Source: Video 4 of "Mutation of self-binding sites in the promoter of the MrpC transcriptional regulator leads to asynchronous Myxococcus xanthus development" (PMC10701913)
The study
The authors ask how negative autoregulation of the transcription regulator MrpC affects the multicellular developmental program that the bacterium Myxococcus xanthus enters when starved. They film strains with altered mrpC control.

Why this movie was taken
It is a comparison strain. The esp mutant lacks the Esp signalling system, which normally induces turnover of MrpC protein; its mrpC promoter is not the altered one. Cells were grown to a confluent layer on the bottom of a 96-well plate, then the medium was replaced with starvation buffer (submerged culture, 32°C). The centre of one well was imaged in a plate reader every 30 min. Single greyscale panel, no fluorescent marker. The printed clock, in hours after starvation, runs from 4.0 to 72.0 hr. Scale bar 250 µm; single cells are not resolved.

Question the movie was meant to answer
How does the layer of esp mutant cells reorganise during starvation, and do any multicellular groups that form change position, shape or darkness over time?

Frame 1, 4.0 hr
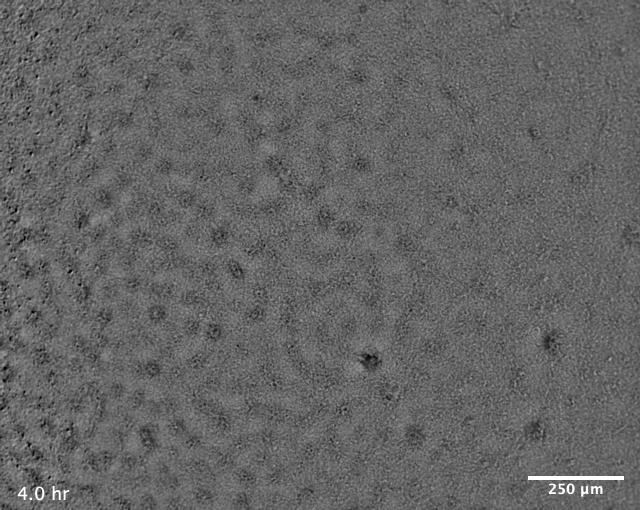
The system is a layer of *Myxococcus xanthus*, rod-shaped soil bacteria that glide over surfaces and respond to starvation collectively. From other work, nutrient loss triggers the stringent response and cell-cell signalling, and MrpC then accumulates. With FruA, which it helps induce, MrpC switches on genes for aggregation and sporulation. Cells gather into mounds that become spore-filled fruiting bodies, while others lyse or remain outside as peripheral rods. Two brakes restrain MrpC: it represses its own promoter, and Esp signalling promotes its proteolysis. This strain lacks the second brake but keeps the first, so MrpC should build up sooner. The movie asks what that does to group formation and whether groups, once formed, stay put.

At 4 hr the cells still form a nearly continuous sheet, with no mature, dense fruiting bodies. The sheet is not uniform, however: faint, diffuse patches roughly 30–50 µm across are scattered through it, most densely toward one side. Since unlabelled cells darken the image where they pile up and scatter light, these are probably slight local thickenings, perhaps the first aggregation centres. A single frame cannot distinguish them from unevenness left by growth or settling, and the few darkest spots could be clumps or debris. Whether the patches darken, move or disperse will decide.

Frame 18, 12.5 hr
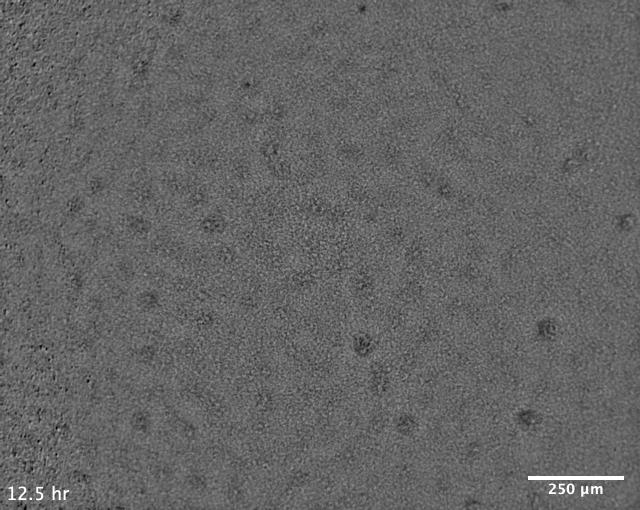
The starving layer fluctuates in thickness but does not yet build mounds. Thickenings present at 4 hr sharpen and dot more of the sheet by 5.5 hr, at fairly regular spacing, then weaken from 6 hr to about 8.5 hr and change little up to 12.5 hr. They fade in place: at 12.5 hr about 60% of the 5.5 hr sites are still darker than their surroundings, against 14% expected by chance. The layer's fine texture stays as sharp as before, so defocus is an unlikely cause. The whole pattern's small common shift is movement of the field, not of the groups.

The early patches are therefore shallow crowding that thins without being erased, not committed fruiting bodies. Gliding cells probably leave these sites about as easily as they enter, perhaps because MrpC and FruA activity is still too low to hold them. Similar patches are present at 0 hr in this paper's other movies, so some may be left over from growth or settling. In other work many early aggregates disperse completely, cells moving to growing neighbours (PMC10654071); here the sites persist. Losing Esp has not produced mature mounds by 12.5 hr.

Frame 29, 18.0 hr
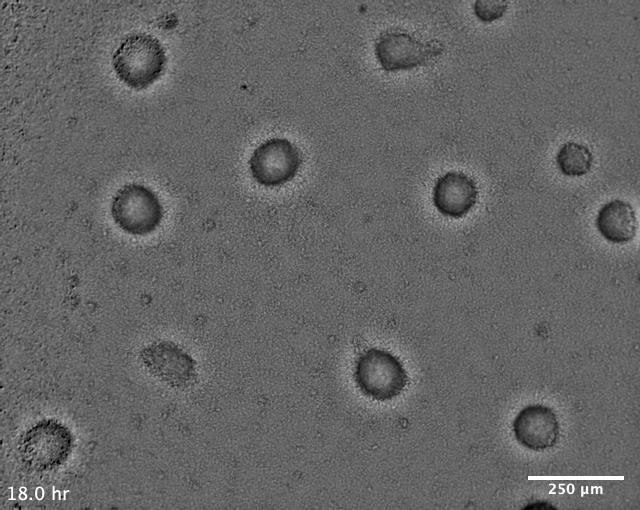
The starving cells have now committed to aggregation, building large compact mounds in about four hours. At 13.0-13.5 hr the faint thickenings darken again, mostly at the sites marked at 5.5 hr, so the layer had kept its early pattern. By 14.5-15 hr neighbouring ones had drawn into lumpy clusters, some visibly paired, which fused and rounded up by 16-17 hr. About a hundred patches give way to roughly a dozen mounds. Most are now discs about 90-130 µm wide with sharp edges, while two clusters lag, still irregular or tailed. The rounding suggests cohesive cells minimising their exposed edge.

Many small patches between mounds faded as the mounds grew, so cells probably left them for larger neighbours, as in the coarsening described in other work (PMC10654071). Some of the darker patches became mounds or were absorbed, but at least one nearly vanished, so early darkness did not predict success.

The abrupt onset fits MrpC and FruA crossing a threshold, with C-signalling between crowded cells probably favouring retention, though none of these is measured here. Once compact, the mounds largely hold position through 18 hr. Their darkness reports thickness, not sporulation.

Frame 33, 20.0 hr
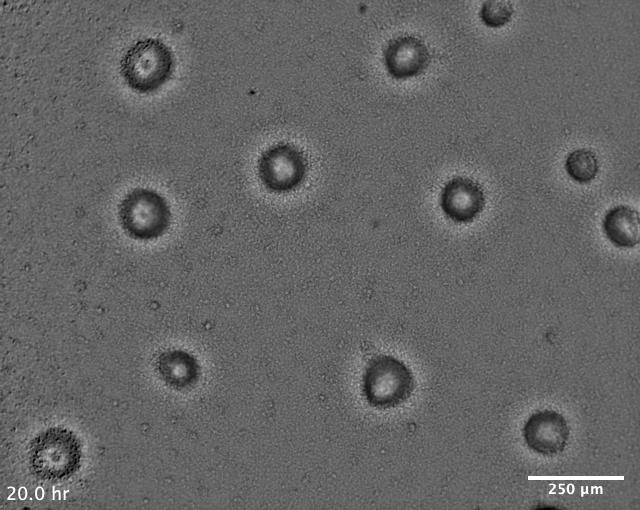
The aggregates are now consolidating: cells already gathered pack into rounder, probably taller mounds, and no new mound appears. The two laggards catch up. One draws in its tail, mostly by 19.0-19.5 hr, while the other goes from a faint, ragged patch about 150 µm long to a darker disc about 105 µm across. The delay therefore looks like slower assembly, with cohesion and continued gliding inward probably finishing the job, although some cells could also have left. The cell-scale texture of the surrounding layer is meanwhile weakening, as expected if cells there are joining mounds, lysing or lying flatter.

The established mounds gain a darker rim and brighter centre, which fits doming, since a thick dome can refract light like a lens. The bright centre need not be hollow or sporulating: confocal work on wild type finds rods densest toward the middle of the mound base, with rods most tangential about 20-40 µm out (PMC11559036).

Relative to a fixed speck, most established mounds stay within about 5 µm. The largest has begun to shift, by about 7 µm, and its bright centre now sits off to one side, so anchoring is not yet complete.

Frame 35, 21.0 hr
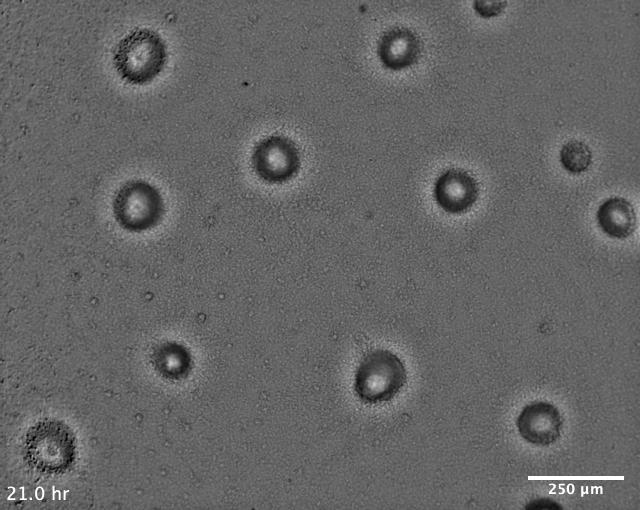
The mounds continue to tighten, with no new recruitment visible and no merging, but one of them is moving as it does so. The largest mound shifts about 10 µm within this hour relative to the fixed speck and the small features around it, with both its leading and trailing edges advancing and its bright centre lying toward the leading side. Cells inside are probably still gliding with a shared bias, or gripping the surface better on one side. The other well-formed mounds stay within a few micrometres.

The smaller former laggard turns from a slightly oval, ragged disc into a rounder, darker one about 100 µm across with a sharp bright centre, most of this by 20.5 hr. Two or three other paler mounds also gain a darker rim and clearer centre. Later assemblers thus seem to be reaching the domed state of the early ones, probably as cells already inside pack and stack higher, although a slight focus change could add to the contrast.

Doming is not uniform: the smallest mound, about 85 µm wide, stays flat and grainy.

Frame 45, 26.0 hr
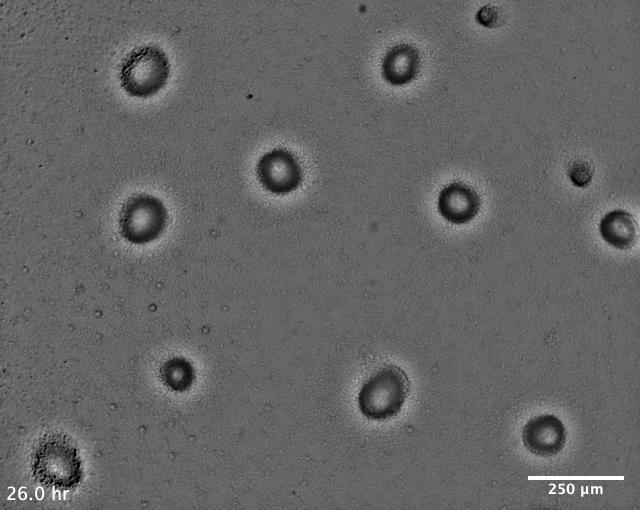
Nearly every mound contracts, typically by 5-7% in width, and small, late ones change most. The small flat mound shrinks from about 85 to 67 µm and darkens, mainly by 23.5 hr, so low cell number did not prevent it from compacting. The former laggard shrinks from about 103 to 90 µm and its bright centre fades markedly, while the larger mounds keep theirs. The mound at the field's edge becomes a dark core with a paler remnant on one side. Cohesive cells are probably packing closer and higher, though some may be leaving; neither spore formation nor lysis can be read here.

The largest mound moves a further 10 µm or so and stops by about 24 hr, leaving a pale crescent on its trailing side. In all it has travelled nearly 30 µm since 18 hr, about a fifth of its width, so its cells probably glided together and left a thin remnant behind. The small mound's centre shifts about 10 µm as it contracts; most others agree within several micrometres, and none merges.

The surrounding layer keeps losing cell-scale texture gradually, as if fewer moving cells remained there. Its extra smoothness at 26.0 hr itself is brief, so focus probably adds to that frame.

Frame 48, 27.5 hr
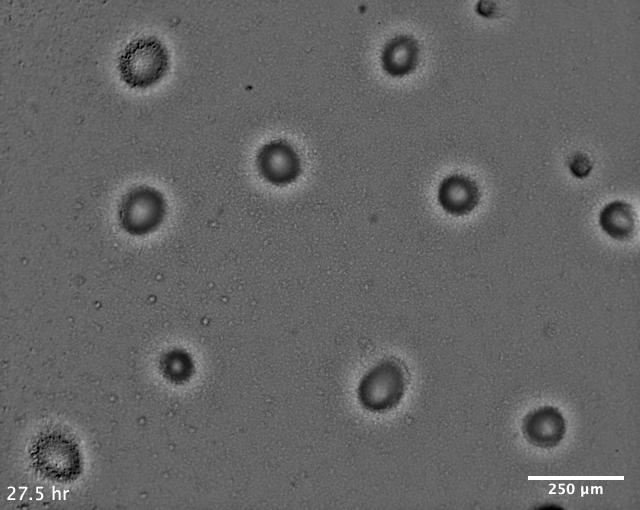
The mounds begin a clear internal change: their bright centres fade, while no group forms, merges or disperses. In 90 minutes many centres lose about a quarter to a half of their extra brightness, the largest mound's rather more, and dark rims soften. Small features between mounds and the fixed speck stay as distinct as before, so focus is unlikely to be the cause. Cells are probably redistributing beneath the dome surface, or the dome is changing curvature and focusing less light. Neither is evidence of sporulation or lysis.

Contraction slows to about 1-3 µm: the small late mound is near 66 µm and the former laggard still near 90 µm. The largest mound keeps its dark body and faint pale crescent, so its uneven internal packing persists.

Against the fixed speck, the mounds keep their places within about 5 µm, and the dark edge emerging at the field's border is brought in by field movement. Cells may still circulate inside, and some may be starting to differentiate into spores, as reported for *M. xanthus* fruiting bodies, but single cells are unresolved. The esp mutant's mounds now behave as anchored groups.

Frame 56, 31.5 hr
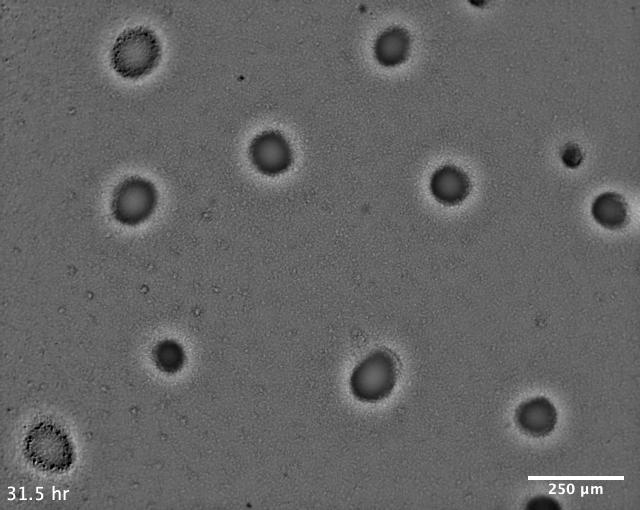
The mounds stay where they are but turn more opaque, so the change remains internal. Their bright centres keep fading, most of it by about 29.5 hr, and by 31.5 hr most are nearly uniform dark discs only 2-5% narrower than before. The former laggard loses its bright centre completely. All the mounds pass the halfway point within about two hours of one another, around 26.5-28.5 hr, whatever their size. Cells are probably packing the interior more evenly and scattering more light, although a flatter dome would also weaken the lens effect. Rods may be rounding into spores: in wild type, numerous spores appear roughly 12 h after mounds, mostly within 20 µm of the centre (PMC11559036). This contrast cannot show whether the same is happening here.

Mounds differ in how far they have gone: the two with grainy rims remain rough and less solid, and the largest keeps a faint pale crescent. Against the fixed speck, most centres agree within about 5 µm, with no merging or dispersal. The esp mutant's groups thus mature in place.

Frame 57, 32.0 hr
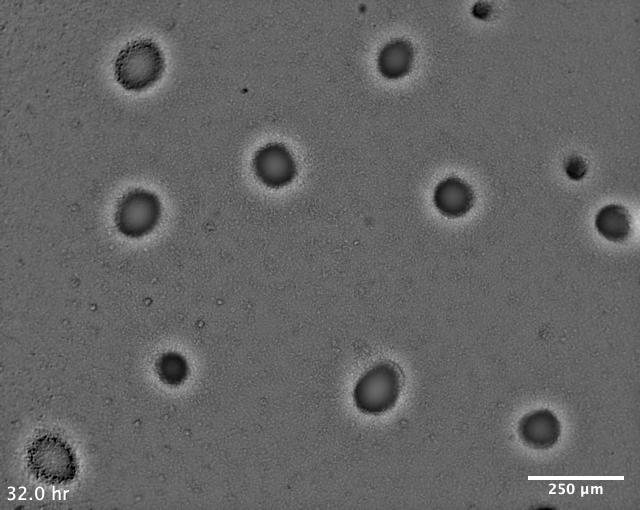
The esp mutant's mounds show no clear change in this half hour: none forms, merges, splits or disperses. Every mound shifts by the same roughly 35 µm as the fixed speck and the small features of the surrounding layer, so the field moved and the groups stayed anchored, their relative positions agreeing within about 5 µm. The small compact group now fully visible at one edge, about 50 µm across, was carried into view rather than newly assembled.

Internal opacity also holds. Most mounds remain dark with only weak centres, the former laggard is still uniformly dark, and the largest keeps its pale crescent. The bright centres have not returned, which modestly supports real packing over defocus. One grainy-rimmed mound looks slightly smoother, but the change is too small to call remodelling. Cells may still be circulating or differentiating into spores inside, but a steady outline cannot distinguish active traffic from arrested cells.

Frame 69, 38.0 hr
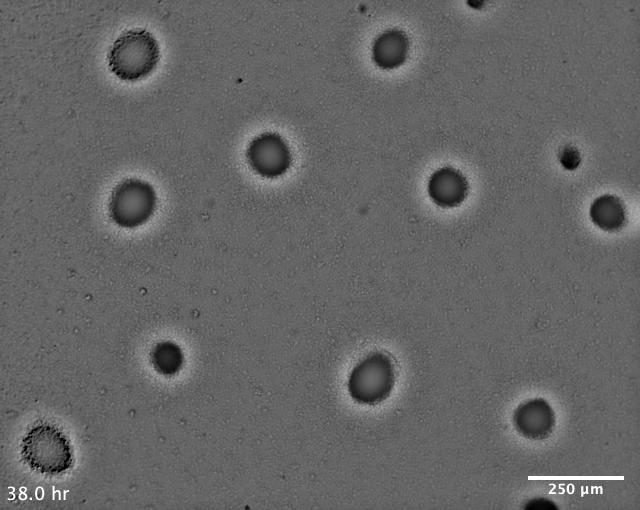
The esp mutant's mounds have reached a plateau. Across six hours none forms, merges, splits or disperses, and most keep their width within about 2 µm and their opacity. Against the fixed speck, their centres agree within about 5 µm, so the roughly 30 µm common shift, mostly in the last hour, belongs to the field, which also brings the dark mound at the border further into view.

The small compact mound still darkens slightly, so packing there may not be finished. The two grainy-rimmed mounds do not solidify further: their centres keep their brightness and their rims stay rough. The largest mound's pale crescent is still present. The surrounding layer also looks smoother at the end, which is partly focus in the last frame, so its cells cannot yet be said to have changed.

A long-held outline suggests that gathering has ended and mound cells stay put, perhaps because cohesion and falling motility retain them. In other work, *M. xanthus* rods convert to immobile spores by about this stage (PMC11559036), and esp mutants sporulate early, but neither can be read from this contrast.

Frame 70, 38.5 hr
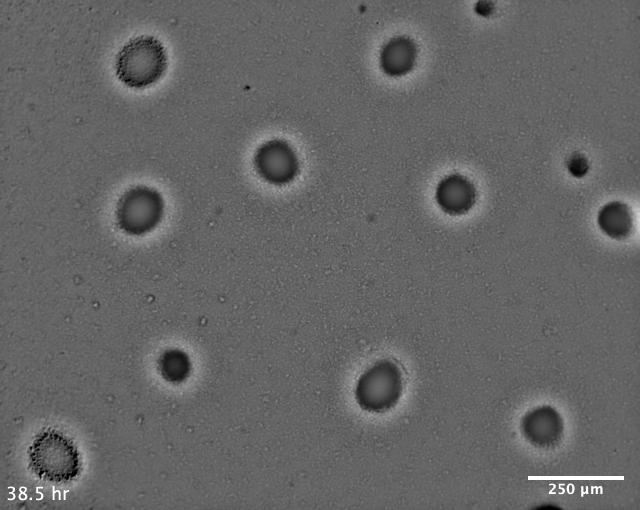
The plateau continues: over this half hour, the esp mutant's mounds neither gather more cells nor lose them visibly, and none merges, splits or disperses. Every mound shifts by the same roughly 25 µm as the fixed speck and the small features of the surrounding layer. After correction their centres agree within a few micrometres, so the field moved while the groups stayed anchored. That movement also carries the small compact group at one border further into view and the dark mound at the opposite border almost out of it.

The smooth mounds keep their width and opacity, and the largest keeps its faint crescent. The two grainy-rimmed mounds also hold their centre brightness, and their rough rims probably mark less orderly packing at the edge. Cells may still be circulating or becoming spores within these steady outlines, but neither is resolved.

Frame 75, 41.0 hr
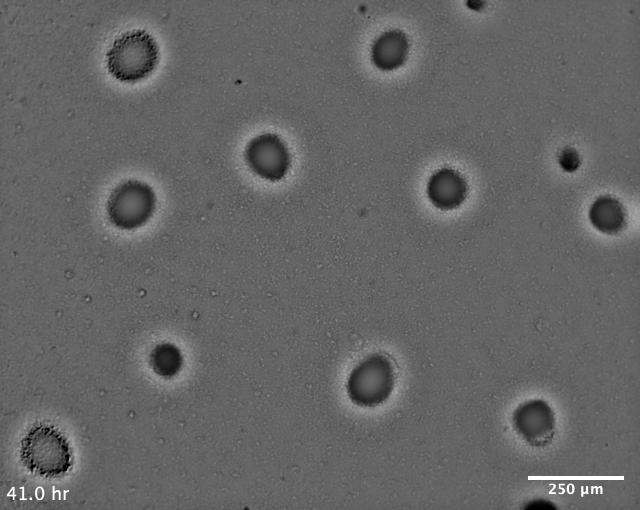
The plateau breaks locally: the mound near the lower border of the field starts to extend along one side. A grainy fringe shows beyond its edge at 39.0 hr and is a clear crescent by 40.0 hr. By 41.0 hr this side has advanced about 13 µm, roughly 5 µm per hour, lengthening the mound from about 107 to 122 µm, while the dark body and its opposite edge stay put. Cells therefore appear to have moved outward as a thin, loosely packed sheet, rather than being left behind by a shrinking body. Because the crescent lasts through several frames while neighbouring mounds stay sharp, it is unlikely to be defocus. Spreading of lysed material cannot be excluded, and single cells are unresolved. Gathering may be over, but some cells at a mound's margin can evidently still move.

The central mound also lengthens by about 5 µm toward one side and becomes slightly angular, while the rest keep their width and opacity. Corrected against the fixed speck, centres agree within a few micrometres, apart from the 5 µm that the extension itself adds. The esp mutant's mounds remain anchored, without merging or dispersing.

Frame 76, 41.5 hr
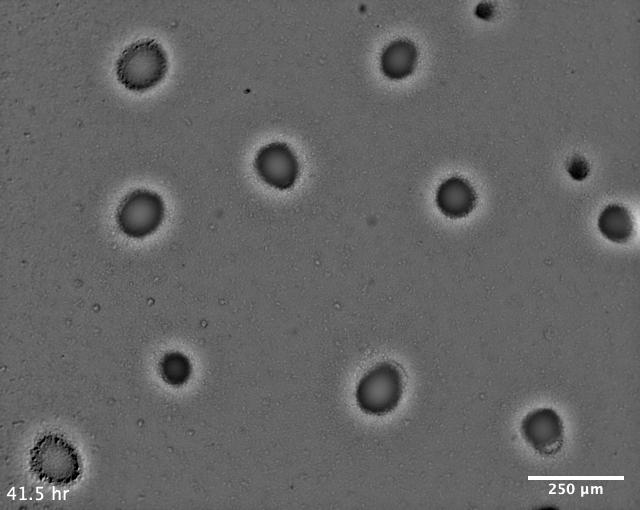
The esp mutant's mounds hold their state over this half hour; none gathers more cells visibly, and none merges, splits or disperses. Every mound shifts by the same roughly 33 µm as the fixed speck and the small features of the surrounding layer. After correction their centres agree within a few micrometres, so the field moved and the groups stayed anchored.

The mound near the lower border keeps its dark body and thin grainy crescent, which has advanced by no more than about 2 µm. The cells in the fringe remain attached to the mound, so this does not look like the start of break-up, although half an hour is too short to exclude slow loss of cells. The central mound also keeps its angular side. One grainy-rimmed mound looks slightly smoother along part of its edge, but its rim has fluctuated this much before. Cells in the mounds are probably held by cohesion and reduced motility; whether they are sporulating remains unreadable here.

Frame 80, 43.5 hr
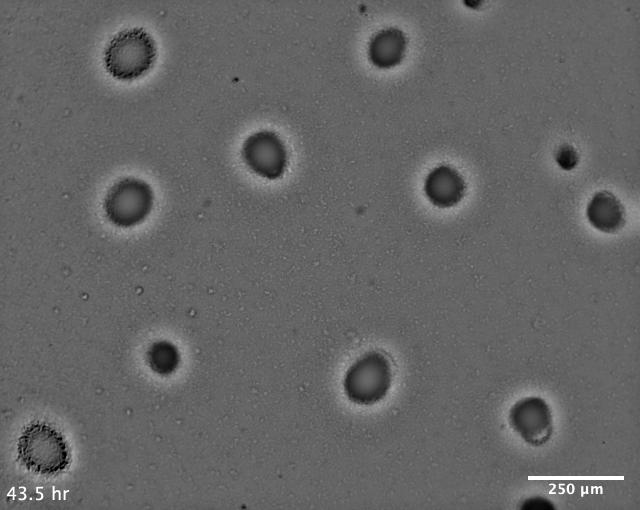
The esp mutant's mounds stay anchored, but extension at the margin is no longer limited to one or two of them. The mound near the lower border keeps its thin crescent, now somewhat brighter and more sharply set off from the dark body, and it has advanced only about 3 µm more, so the spreading has nearly stopped. The mound near the side border gains a paler, grainy fringe along one side from about 42.5 hr, and that edge lies a few micrometres further out than at 41 hr. Because the mound is close to the edge of the field, where illumination is uneven, its width is less certain than its fringe. Cells in these margins are probably moving outward in a thin layer, although local lysis could look similar.

The central mound's angular side is slightly more pointed, while the small compact mound and most others keep their width and opacity.

All groups share the fixed speck's roughly 40 µm shift and agree within about 5 µm once corrected, so remodelling at the edge still moves no mound. None merges or disperses.

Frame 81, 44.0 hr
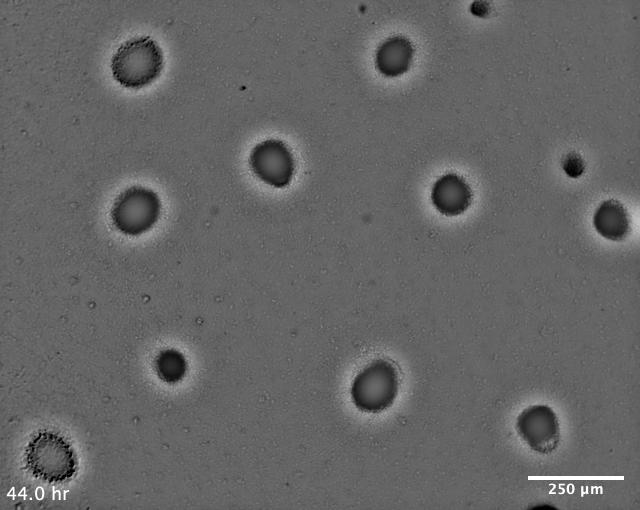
The esp mutant's mounds stay anchored over this half hour, and the new fringes at their margins persist. The mound near the side border still carries its grainy fringe at 44.0 hr, darker than at 43.5 hr, and the edge stays a few micrometres further out than before the fringe appeared, so cells have extended there rather than flickered in and out of focus. The mound near the lower border keeps its crescent at the same width, though duller and less sharply set off; such brightening and dulling from frame to frame is probably optical, around a real thin margin.

One grainy-rimmed mound looks smoother while the other remains rough. Fine texture in the surrounding layer also softens a little; part of this may be focus, but texture there has been declining for several hours, as if fewer cells were moving in the layer.

All groups share the fixed speck's roughly 30 µm shift, agreeing within a few micrometres once corrected, and none merges or disperses. Their cells probably remain held by cohesion and reduced motility; sporulation is still unreadable.

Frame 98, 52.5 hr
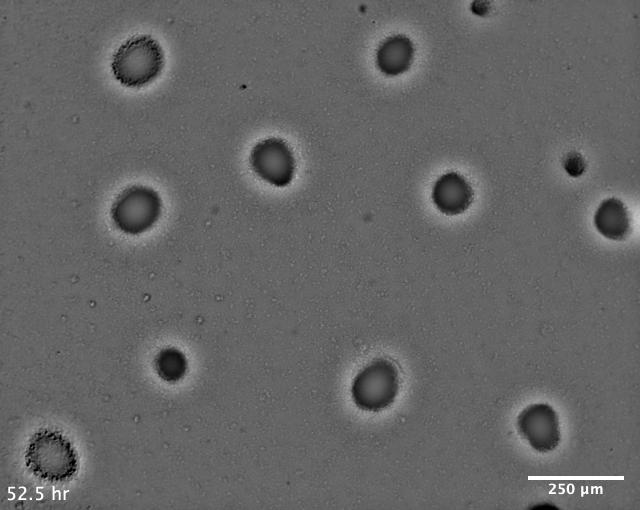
The esp mutant's mounds remain anchored through these 8.5 hours, and the clear event is that the late extensions fill in. In the mound near the lower border, the pale crescent is still distinct at 45.5 hr, shrinks by 47-48 hr and is essentially gone by about 49.5 hr, staying dark afterward. The overall outline holds at about 130 µm, so the fringe darkened in place instead of being shed or drawn back. Cells probably packed it more thickly, though a change in its surface slope could also contribute; closure argues against break-up or lysis. The mound near the side border likewise keeps its longer outline, gains another 2 µm or so by 49 hr, and its fringe darkens.

The largest mound keeps its faint crescent, the central one its pointed side, and two rims stay rough. Against the fixed speck, centres agree within a few micrometres, with no merging or dispersal. The surrounding layer's texture levels off by about 46 hr, at less than half its strength at 18 hr, and now looks almost the same from frame to frame. Most cells are probably immobile or gone from the layer by now, some perhaps as spores, but a few margins evidently stayed adjustable until about 49 hr.

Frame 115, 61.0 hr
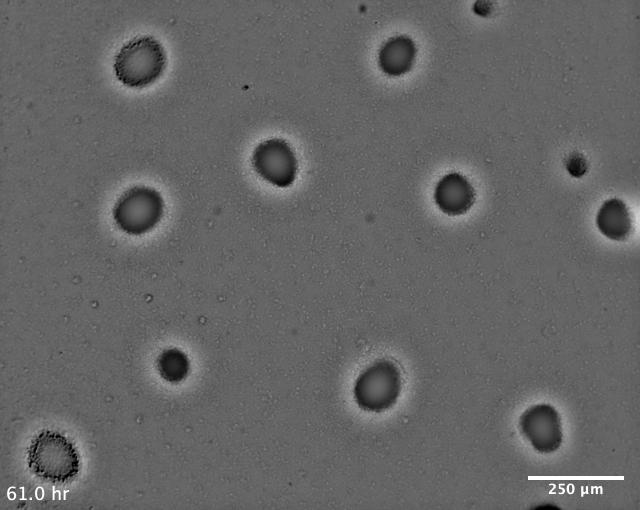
The esp mutant's mounds appear to have reached their final form, since even the margins, the last parts seen to rearrange, are now quiet. Over 8.5 hours the mound near the lower border keeps its filled-in edge dark, so that closure has lasted. The largest mound retains its faint crescent, the central one its pointed side, and two rims stay rough, which suggests that irregular packing has been fixed in place.

Mounds, speck and small features of the surrounding layer share a shift of about 6 µm and agree within a few micrometres once corrected. No group moves, merges or disperses. The fine texture between mounds repeats itself from frame to frame, as expected if few cells there still glide.

Cells are probably now held by cohesion and lost motility, many perhaps as spores, though balanced circulation inside a mound would look the same. Because this strain retains MrpC autorepression, the stability indicates that losing Esp-dependent turnover is not by itself enough to make finished mounds mobile or unstable, although MrpC is not measured here.

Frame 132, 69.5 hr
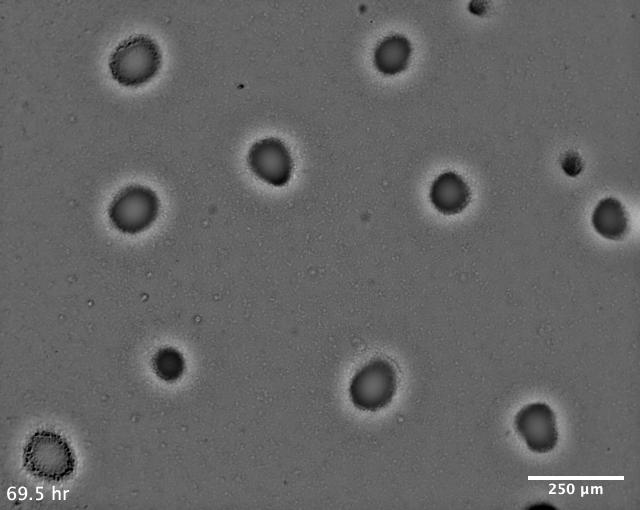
The esp mutant's mounds stay in the settled state they reached by about 50 hr: over these 8.5 hours none shrinks, merges or disperses, and outlines hold within 1-2 µm. The one exception is small: the mound near the lower border lengthens by a further 3 µm or so on the side that extended earlier, so a little creep or settling continues there. All share the fixed speck's net shift of about 13 µm and agree within a few micrometres once corrected, so the field moved and the groups did not. The filled-in margin stays dark, the largest mound keeps its faint crescent, and the central one its pointed side. The two rough rims sharpen and soften between frames along with the texture of the surrounding layer, so this is focus rather than cells rearranging.

Almost 20 hours with so little remodelling make lost motility, probably with many cells now spores, a better explanation than circulation that happens to balance, though neither is resolved here. Small features outside the mounds also keep their places, so no fresh recruitment is visible. Without Esp but with MrpC autorepression intact, these groups seem to finish development as fixed fruiting bodies.

